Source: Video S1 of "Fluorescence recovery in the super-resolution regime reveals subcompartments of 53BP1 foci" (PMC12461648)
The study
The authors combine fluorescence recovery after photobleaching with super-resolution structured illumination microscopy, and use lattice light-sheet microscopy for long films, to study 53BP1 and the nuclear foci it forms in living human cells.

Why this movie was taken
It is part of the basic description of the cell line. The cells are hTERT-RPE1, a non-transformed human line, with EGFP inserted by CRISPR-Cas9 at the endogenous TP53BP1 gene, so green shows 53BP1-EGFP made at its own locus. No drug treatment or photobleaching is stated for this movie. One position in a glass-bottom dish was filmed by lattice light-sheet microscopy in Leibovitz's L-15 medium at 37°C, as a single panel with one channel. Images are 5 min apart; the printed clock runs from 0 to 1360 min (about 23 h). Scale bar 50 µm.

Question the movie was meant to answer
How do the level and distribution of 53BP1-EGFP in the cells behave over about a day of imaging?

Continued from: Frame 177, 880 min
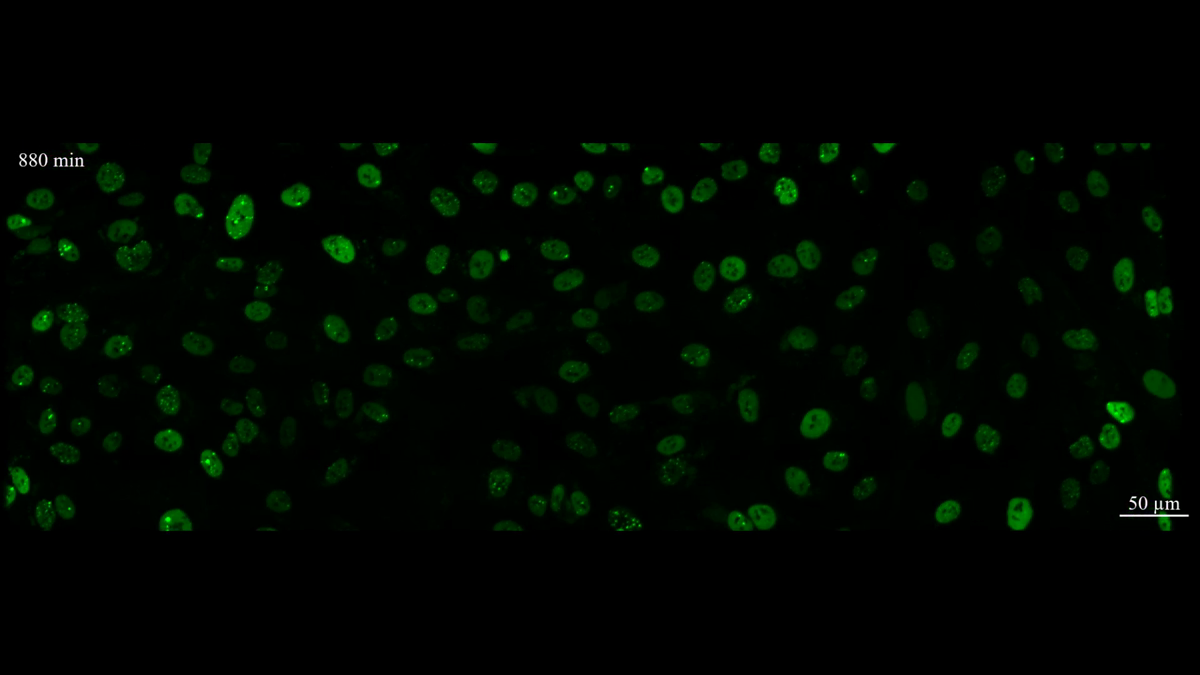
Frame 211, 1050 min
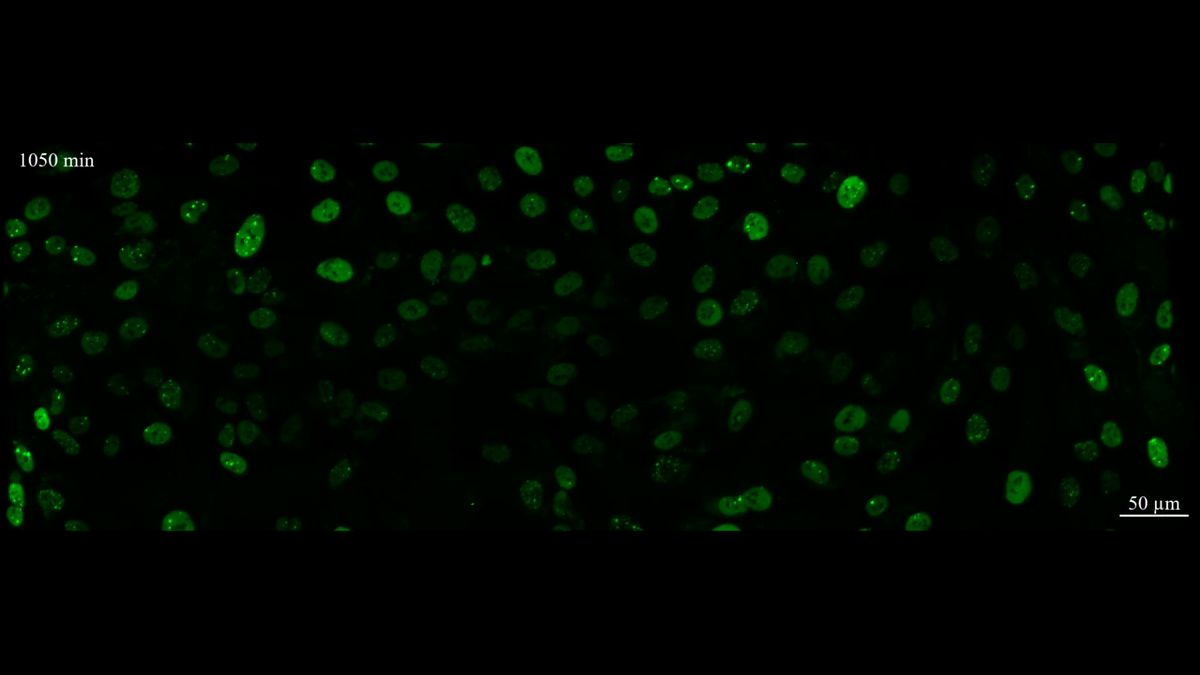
The division near the upper left edge completes: each daughter gathers 53BP1 into a patch at 895 min, about 20 min after the furrow, and holds a small nucleus by 910 to 920 min, with spots by 945 min.

Two large cells lose their normal nuclei without dividing. The tall nucleus right of centre stays uniform, moves away, and between 945 and 1050 min shrinks from about 340 to 180 µm² while its brightness more than doubles and its total signal changes little. Its remaining 53BP1 is being packed into a condensing nucleus, which suggests a dying cell rather than prophase. The large oval near the right edge loses more than half of its signal between 905 and 925 min as haze spreads through its cytoplasm and a long process, and it remains a pale, unrounded ghost, as after lasting nuclear rupture.

Elsewhere, cells handle their lesions individually. Below the upper edge, a bright, notched nucleus loses most of its 53BP1 spots between 880 and 965 min, keeps a strong diffuse pool, and shows one clear spot again at 1050 min. A nearby foci-rich nucleus keeps many assemblies throughout; a smooth, round nucleus that slides past it has only a few rim spots by 1050 min.

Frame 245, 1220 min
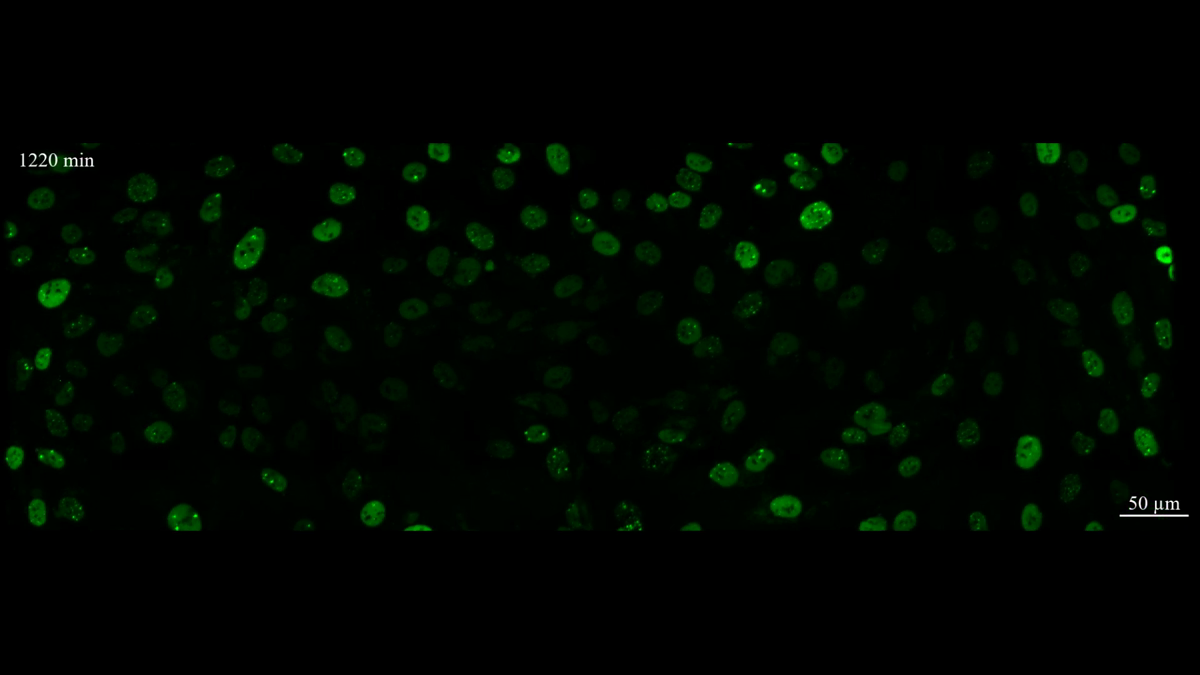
One cell at the upper edge, left of centre, goes through mitosis. Its 53BP1 spills from the nucleus at 1120 min, fills the part of the cell in view by 1125 min, and a furrow divides it at 1160 min, about 40 min later. At 1175 min each dim daughter holds a bright ring or cluster of 53BP1, by 1190 min these are compact nuclei with cleared cytoplasm, and the two then move apart. Division after 19 h of imaging shows that at least some cells still tolerate it.

Several interphase cells load 53BP1 onto chromatin instead of clearing it. Right of centre, the round nucleus that slid past its foci-rich neighbour goes from a few rim spots to distinct foci by 1080 to 1105 min and keeps some to 1220 min. The brightest nucleus above it also develops many stronger foci by 1105 min. New damage, a cell-cycle change or rotation could contribute, but persistence for about two hours disfavours a brief focus shift.

In a small nucleus near the upper edge, several bright foci give way to two or three larger ones by 1160 to 1190 min, perhaps by fusion or by overlap. At the right edge, a very bright nucleus moves fully into view by 1145 min; its single dark centre is probably a nucleolus.

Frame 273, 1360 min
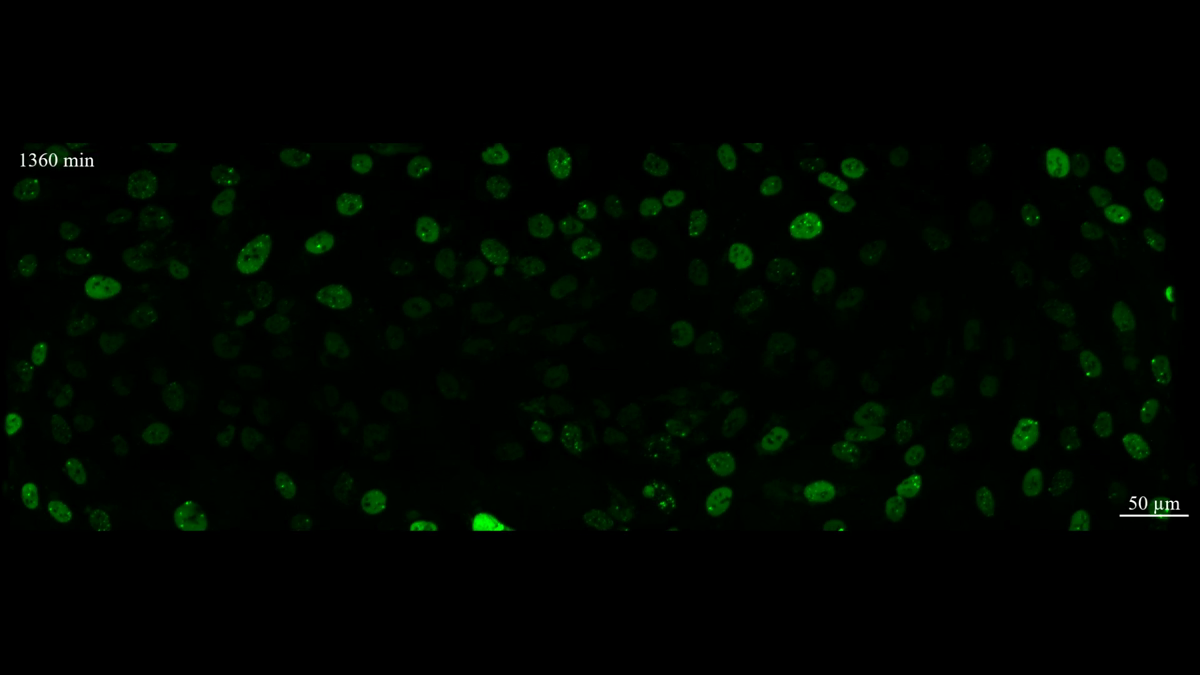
The culture ends the film in interphase, with no clear mitotic entry, and single nuclei still gain and lose 53BP1 foci on their own schedules. In the lower left, an oval nucleus loses its fine spots by about 1290 min but keeps its diffuse pool, while a smaller one nearby goes from several foci to two large ones and then mainly one. Higher up, a compact nucleus gains a distinct focus by 1315 min. The round nucleus right of centre that had gained foci is smoother again, so its assemblies probably lasted hours rather than permanently. Repair, S-phase dissolution or rotation could each contribute.

Near the lower edge, the foci-rich nucleus that had partly left the field migrates inward with its large foci, and the presumed dead-cell body is still attached to it. The body has therefore survived about 12 h against this nucleus, so if it was engulfed, digestion is slow.

The two probable daughters of the long-delayed cell remain dim and undivided almost 15 h after their division, which fits arrest but is too short to prove it. A very bright nucleus enters across the lower edge. It may express more 53BP1, or simply have bleached less outside the field. Surviving cells keep 53BP1 nuclear after 23 h; continued synthesis probably offsets some bleaching, but intensity alone cannot measure 53BP1 loss.

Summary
53BP1 is held in the nucleus, where it shifts between a diffuse pool and foci on chromatin, probably at DNA lesions. At 0 min most RPE1 nuclei show bright, diffuse 53BP1; foci stand out in some by 15 to 30 min, and large ones can last for hours while nuclei move and deform. At mitosis the nucleus contracts, then releases 53BP1 through the cell, usually within one 5 min step. After division, 53BP1 returns to two small nuclei within about 10 to 20 min, and spots soon appear, consistent with early-G1 bodies. Most timed divisions took about 20 to 40 min from release to splitting, including late ones at 835 to 875 min and 1120 to 1160 min; one took an hour (50 to 110 min) and another about two hours (350 to 470 min). A few interphase cells lost 53BP1 from the nucleus without dividing. One near the left edge leaked briefly and recovered (25 to 80 min), as after a resealed envelope rupture. Three large nuclei turned uniform and lost most of their 53BP1 (305 to 415, 840 to 885 and 870 to 925 min); two of them shrank, which suggests death. The nuclei in view rose from roughly 90 to 155, and by 1360 min most were much dimmer, but 53BP1 remained nuclear and many still carried foci.

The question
The movie answers this partly. Distribution is clear: 53BP1-EGFP is nuclear throughout normal interphase, disperses in mitosis (50 to 115 min in the first dividing cell) and returns in daughters (120 to 145 min). Foci vary between cells and over hours, as comparison of 120, 265, 580 and 1360 min shows. Signal level varies several-fold between cells, and the typical nuclear signal falls at least sixfold by 1360 min; this is a minimum, because many nuclei are saturated at the start. Total signal in the field falls less, about three- to fourfold, because there are more nuclei. Whether the protein itself falls is not answered, because bleaching, focus and early saturation are not separated from synthesis and degradation. Division continues to about 1160 min, so some cells tolerate imaging, but without unimaged controls, light stress cannot be excluded.

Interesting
First, the two-hour mitosis exceeded the roughly 90 min reported to trigger p53-dependent arrest through 53BP1 and USP28 (PMC10702821), yet both daughters re-formed foci-bearing nuclei. Neither visibly divides in the remaining 15 h, which fits arrest but is shorter than a typical RPE1 cycle. Confidence in the delay is high, in the daughters' identity to the end moderate. Lineage tracking with DNA and p21 reporters, with and without USP28, would test the outcome.

Second, foci-rich nuclei are dim in the nucleoplasm early on: across nuclei that are not heavily saturated, spot contrast falls as diffuse level rises for about the first 5 h, but the link is gone by about 880 min. This could reflect cell-cycle stage, 53BP1 drawn into foci, or saturation hiding foci in bright nuclei. Confidence is moderate for the early trend, low for the cause. A PCNA or FUCCI reporter and unsaturated measurement of total and focal signal would separate these.

Third, mid-field nuclei start brighter than those near the edges (0 min) but end clearly dimmer (1360 min), and a very bright nucleus enters from below. Long-imaged residents are probably more bleached than newcomers, since uneven illumination alone would not reverse the order, though changing focus could contribute. Confidence is moderate. Tracking residents against immigrants, and imaging an unexposed neighbouring field at the end, would test it.

